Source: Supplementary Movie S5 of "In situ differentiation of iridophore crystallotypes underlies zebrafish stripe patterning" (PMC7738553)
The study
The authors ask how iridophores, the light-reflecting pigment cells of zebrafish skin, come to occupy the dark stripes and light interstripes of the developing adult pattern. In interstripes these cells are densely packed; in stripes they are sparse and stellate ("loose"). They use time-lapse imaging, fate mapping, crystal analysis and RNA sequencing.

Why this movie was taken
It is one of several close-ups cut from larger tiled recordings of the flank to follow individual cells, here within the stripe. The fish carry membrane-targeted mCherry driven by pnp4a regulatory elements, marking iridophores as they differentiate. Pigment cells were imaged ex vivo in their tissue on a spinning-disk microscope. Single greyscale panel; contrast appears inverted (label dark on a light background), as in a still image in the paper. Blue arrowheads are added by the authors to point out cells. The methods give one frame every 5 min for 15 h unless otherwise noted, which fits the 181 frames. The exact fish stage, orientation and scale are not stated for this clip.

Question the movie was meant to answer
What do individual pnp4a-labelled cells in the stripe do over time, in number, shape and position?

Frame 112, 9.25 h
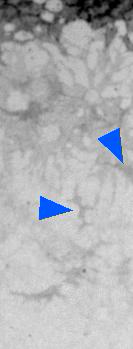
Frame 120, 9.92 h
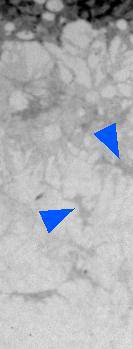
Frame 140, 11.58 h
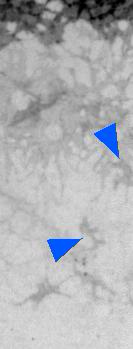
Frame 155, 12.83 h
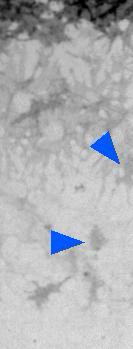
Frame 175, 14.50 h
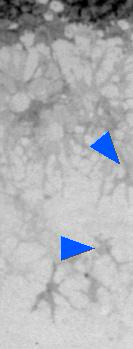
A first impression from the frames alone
Compact labelled bodies change place between frames, one trailing a thin tail: airineme-like or macrophage-carried membrane?. The frames show dark compact bodies at different places at 9.42, 9.83, 9.92, 10.25, 10.67, 11.50, 12.42 and 12.83 h. At 12.42 h one has a long thin tail running obliquely through otherwise nearly empty stripe. They move or appear far faster than the labelled stellate cells. Established knowledge: zebrafish xanthophore-lineage cells make airinemes, vesicle-tipped processes pulled out by macrophages. Inference: macrophages may here carry pnp4a-labelled membrane, as signalling processes or as cleared debris. Autofluorescent immune cells with engulfed material could look the same, and no body can be followed continuously in the sampled frames.

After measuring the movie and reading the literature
Fast bodies are probably scavenger cells carrying debris
Small labelled bodies that change place quickly in the developing zebrafish stripe are real, and are most simply (but without a cell marker) explained as roaming immune cells carrying swallowed material, one showing a brief thin tail.

What these bodies are cannot be proved here: the films have one colour, no macrophage marker and no fish without the transgene, so identity is confirmed for none.

That they exist is clear. Growing zebrafish skin contains immune cells as well as pigment cells. The first reader noticed compact dark bodies changing place, one with a thin tail. Viewing frames 112-171 (all but one) confirms this. The bodies are often split into spots or small rings, and similar ones occur earlier and later. Dark transient detections outnumber opposite-sign ones 209 to 26, though these are detections rather than cells. The apparent shift is a median 22.5 pixels per 5 min, possibly mixing several bodies; the one stellate cell measured moved about 1 pixel and drift was 0.1 pixel.

They are clear in 2 of 4 other movies and faint in the other two. Only one body, in S3, could be followed for about three hours. It crawls and changes shape without a visible thread. Against a single explanation, it is slower (8.8 pixels per 5 min) and less granular than the S5 bodies.

Two tails were seen, at frames 150 and 153. The first stands out from 3000 random lines, along a line chosen by eye, and is absent on it two frames before and one frame after. Its end lies a few pixels from the body's previous position, which suggests a trailing process or smear. The second does not fit that simply. Neither was seen joined to a labelled cell, but an arrowhead hides part of the area.

The best explanation, by inference, is roaming macrophages or related cells carrying engulfed labelled debris; autofluorescence is the main rival. The airineme reading is weak: Eom et al. 2015 did not observe fast projections from pnp4a-positive iridophores. A xanthophore-lineage source remains possible, since such cells weakly express pnp4a.

The source paper does not discuss these bodies in the text, legends and figures examined; Supplementary Fig. 1e, which shows this clip, leaves them unmarked. The nearest paper, Eom et al. 2015, marks a macrophage carrying mCherry-positive debris in a similar film. Only the promoter is new.

One caution: of two resting dots, the upper vanishes near frame 82 with no visible carrier; the lower is merely covered by an arrowhead, as the published still shows.

Overall: observation confirmed, macrophage reading plausible, signalling reading unsupported, interest low.

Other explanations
1. Autofluorescent leukocyte with no transgene product: about 20%. Would look identical here; not excluded.
2. Airineme dragged by a macrophage, from weakly pnp4a-positive xanthophore-lineage cells: about 10% for the tailed bodies, under 5% for most bodies. For: stage 7.5-8.0 SSL matches the period when such projections are frequent, and Supp. Fig. 1e marks xanthophore-like cells weakly expressing pnp4a; the frame-153 tail has no simple trailing explanation. Against: 0 of 2 tails seen joined to a labelled cell, the frame-150 tail lasts one frame and ends near the body's previous position, and the S3 body roams untethered. The arrowhead censors part of the area.
3. Airineme from an iridophore: about 2%. Eom et al. report fast projections were not observed for pnp4a+ iridophores.
4. Motion or z-stack smear making tails and rings: about 25% for the tails; it still needs a moving object.
5. Noise, drift or compression as main cause: rejected. Isolated pixel-sharp black spots at frames 79 and 173 are probably artefacts.
6. Fast migrating pigment progenitors: about 3%; too fast and compact compared with the labelled cells seen here.

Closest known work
Nearest, opened: PMC4764569 (Eom et al. 2015 eLife). Its Video 3 legend marks a macrophage carrying mCherry+ debris among tyrp1b:membrane-mCherry cells at 5-min interval. Same: organism, skin, membrane mCherry, frame interval. Differs: melanophore-lineage promoter. It also says fast vesicle-bearing projections come from xanthophore-lineage cells, are rare in melanophores and were not observed in pnp4a+ iridophores (Video 4). I read legends and passages, not the videos. Left as new: only that similar-looking bodies appear, unmarked, with the pnp4a promoter.
Opened: PMC7479939 (airineme review 2020): macrophages engulf vesicles rich in phosphatidylserine while a tethered filament remains. Differs: xanthoblast source, and a maintained filament, not seen here.
Listing only, not opened: PMC12491826 and PMC9098217.

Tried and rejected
Noise or compression: rejected as main cause by dark versus opposite-sign counts, though S2 gave a weak ratio. Drift: rejected. Link of tails to a labelled cell: none seen, but censored by the arrowhead. Idea that roaming cells removed both resting dots: the lower 'loss' is an overlay artefact; the upper shifts and vanishes at 81-83 with no visible carrier. Linking across S5 is unreliable because steps are comparable to spacing and several bodies occur; the S3 automatic track before about frame 118 is also less secure. Direction of travel was not measured.

